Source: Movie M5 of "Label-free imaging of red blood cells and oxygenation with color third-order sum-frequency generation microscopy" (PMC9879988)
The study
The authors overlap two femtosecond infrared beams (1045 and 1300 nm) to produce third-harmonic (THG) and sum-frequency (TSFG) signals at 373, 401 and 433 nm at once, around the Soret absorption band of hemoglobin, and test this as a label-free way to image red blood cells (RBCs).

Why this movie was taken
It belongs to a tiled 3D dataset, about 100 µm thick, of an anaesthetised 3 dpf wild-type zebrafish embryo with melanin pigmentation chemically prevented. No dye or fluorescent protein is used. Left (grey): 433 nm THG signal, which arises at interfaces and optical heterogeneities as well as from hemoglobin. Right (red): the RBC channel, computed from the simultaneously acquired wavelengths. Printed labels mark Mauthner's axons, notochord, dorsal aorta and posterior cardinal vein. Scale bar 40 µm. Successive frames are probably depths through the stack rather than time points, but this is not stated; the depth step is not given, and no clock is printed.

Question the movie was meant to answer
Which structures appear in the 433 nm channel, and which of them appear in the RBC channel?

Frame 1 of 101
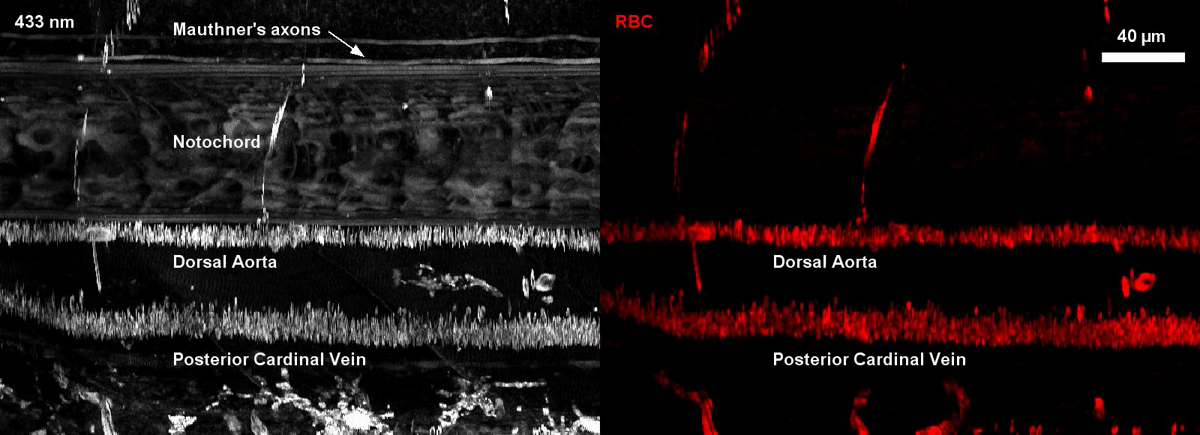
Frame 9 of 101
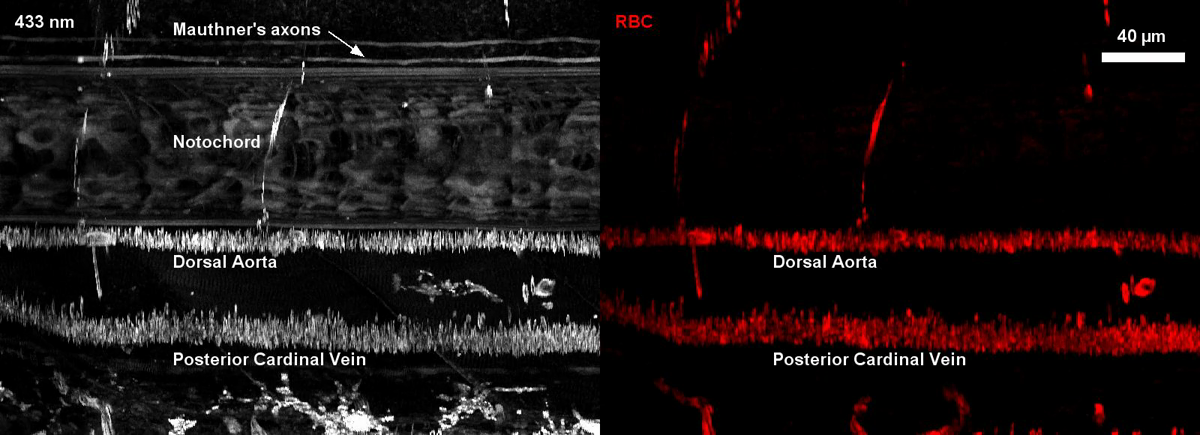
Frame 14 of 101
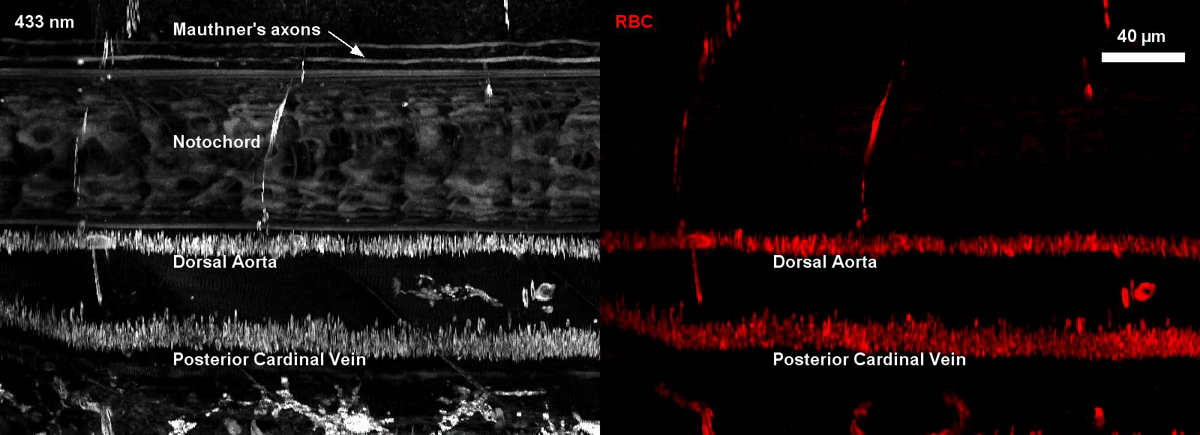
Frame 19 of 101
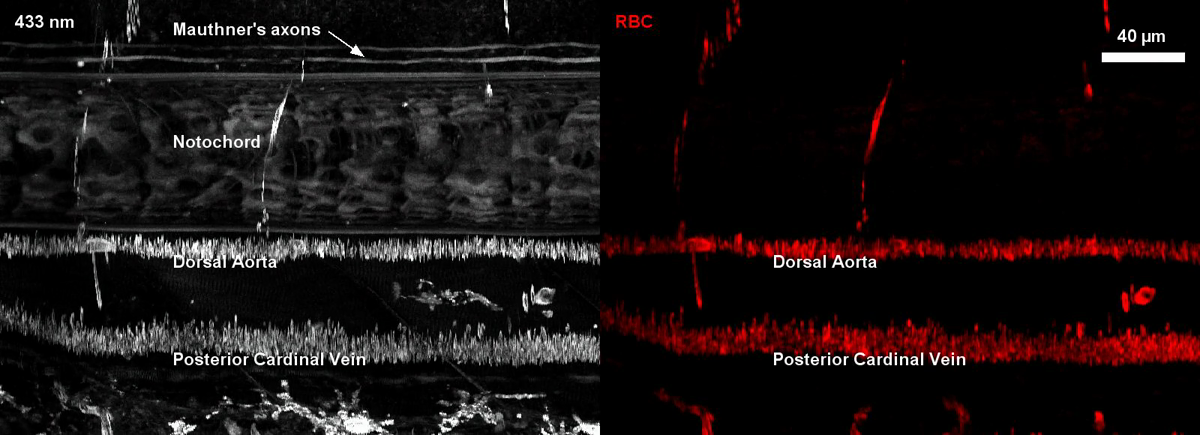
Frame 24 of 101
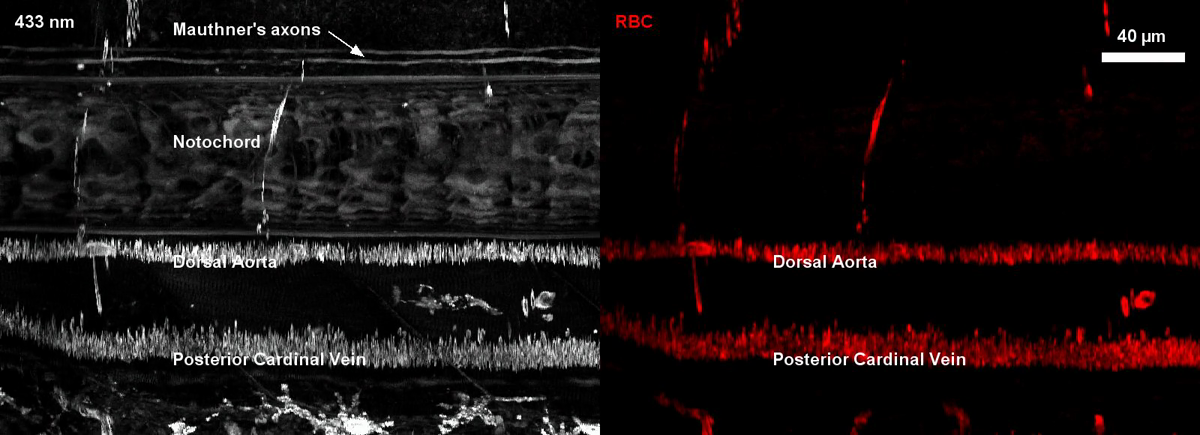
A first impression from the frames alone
Sharply outlined erythrocyte and narrow neighbours apparently outside both flowing streams. Seen: a ring-shaped RBC-positive cell with a dark centre and at least two narrow RBC-positive neighbours lie in the gap between the great vessels, and they are at least as bright as the vessels. The vessel blood is broken into streaks, but the ring-shaped cell keeps a closed outline. Through the rocking view it shifts with the aorta and vein, so it probably lies at a similar depth. Established: fish erythrocytes are flattened and nucleated, and the thoracic duct forms below the aorta at about this age. Inference: this is a slow or stalled erythrocyte in a minor branch, a developing lymphatic, or tissue after leakage. Erythrocytes caught in a lymphatic would be notable, but no wall is resolved.

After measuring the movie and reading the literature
Red cells in a probable aorta-to-vein side branch
A sharply outlined red blood cell and two narrow neighbours between the main trunk artery and vein are real and most likely sit in a small blood-carrying side branch, as some similar cells in a second embryo do, but no complete branch could be traced here.

What could not be shown comes first. Whether these cells lie inside a vessel needs a visible wall, a time series or a continuous path of blood. The movie has no endothelial label and shows one fixed volume being rocked. The path test could be run and failed here: RBC signal covers a median 64-67% of the gap, with a break of 9-10 µm, and never covers all of it in 101 views.

The sighting itself is sound. Between the dorsal aorta and posterior cardinal vein lies a ring-shaped, hemoglobin-positive cell with at least two narrow neighbours. Ring plus attached thin cell measure 12.5 x 9.6 µm; the separate narrow cell 4.3 x 10.6 µm. The dark centre persists in 101 of 101 frames, and the cells are brighter than blood in either vessel. Grey-only neighbours are rejected by the RBC channel. The cluster follows the aorta through the rocking, unlike the intersegmental vessels, consistent with a depth near the aorta.

The most likely home is a small perfused branch. In M4's single planes of a second embryo, six sites in this gap contain RBCs. At three of six they span from aorta to vein; controls cover at most 15%. One of the two ring-containing sites is such a bridge. The other, the closest look-alike, is incomplete, as are two further sites, so the comparison supports the branch without proving it. M3's rendering of the same fish shows such trains, and Fig. 3e ii and iii show a crossing vessel and a short branch. Veins joining the intersegmental vessels and gut arteries joining the aorta are known normal connections.

In M5, an RBC-positive wedge under the aorta, a faint descending strand and a faint streak above the vein hint at a path. That they form one vessel is inference. The ring site has more RBC coverage than six of six controls, though much of this is the cluster itself.

A stalled cell is not required by the sharp outline: the raster advances about 56 µm/s (from Table T1; inference), so slower along-body motion for a fraction of a second suffices. Speed was not measured.

Leakage, stasis or lymphatic capture remain possible. RBCs inside developing lymphatics are reported in mouse mesentery; nothing in M5 shows it. The paper does not discuss this cluster, and its caption identifies the fish as casper. I rate it an accurate sighting of a known kind, with its compartment unproven and low interest.

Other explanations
1. Stalled cells in a blind, forming or pruning vessel: about 10%. For: no complete path seen. Cannot be tested in one volume. 2. Extravasated RBCs in tissue: about 8%. For: incomplete path, isolated look. Against: extra RBC signal toward the vessels, RBCs in the same gap of a second embryo. 3. RBCs in a developing lymphatic (thoracic duct): about 6%. For: position below the aorta. Against: no positive evidence, and 3 of 6 comparable M4 sites are blood bridges; no lymphatic label, so not excluded. 4. Segmentation artefact or pigment cell: about 1%. Against: matching grey and red outlines, dark nuclear-like hole, grey-only neighbours rejected by the RBC channel.

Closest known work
Nearest: PMC9879988 (source, opened): same kind of cells and branches in Fig. 3e and M3/M4, in another embryo. PMC6294260 (opened, passages): about half of trunk intersegmental vessels become veins by joining the posterior cardinal vein, a normal blood path; does not treat this cell. PMC13511000 (opened, passages): gut artery joins the dorsal aorta, anteriorly by 38-58 hpf and posteriorly by 84 hpf; another normal path at this age. PMC5818000 (opened, passages): RBCs leak and enter developing lymphatics in mouse mesentery; precedent for the striking reading in another species and organ, with markers. PMC6737902 and PMC8205915: search abstracts only. Left as new: nothing beyond one unlabelled, undescribed cluster whose compartment is unproven.

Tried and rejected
Complete RBC path through the ring cluster: looked for and not found, 0 of 101 views. All M4 sites as bridges: rejected, only 3 of 6 span the gap. Absolute depth from rocking: not fitted; angle unknown, and one tracked feature was clipped at the frame edge. M2 as a negative control: abandoned, the tested row (the first empty row, near the aorta edge) was poorly chosen and 11 of 30 frames had mask pixels there. Motion or replacement: not testable. Search for erythrocytes in zebrafish lymphatics: no matching case in returned titles and openings.

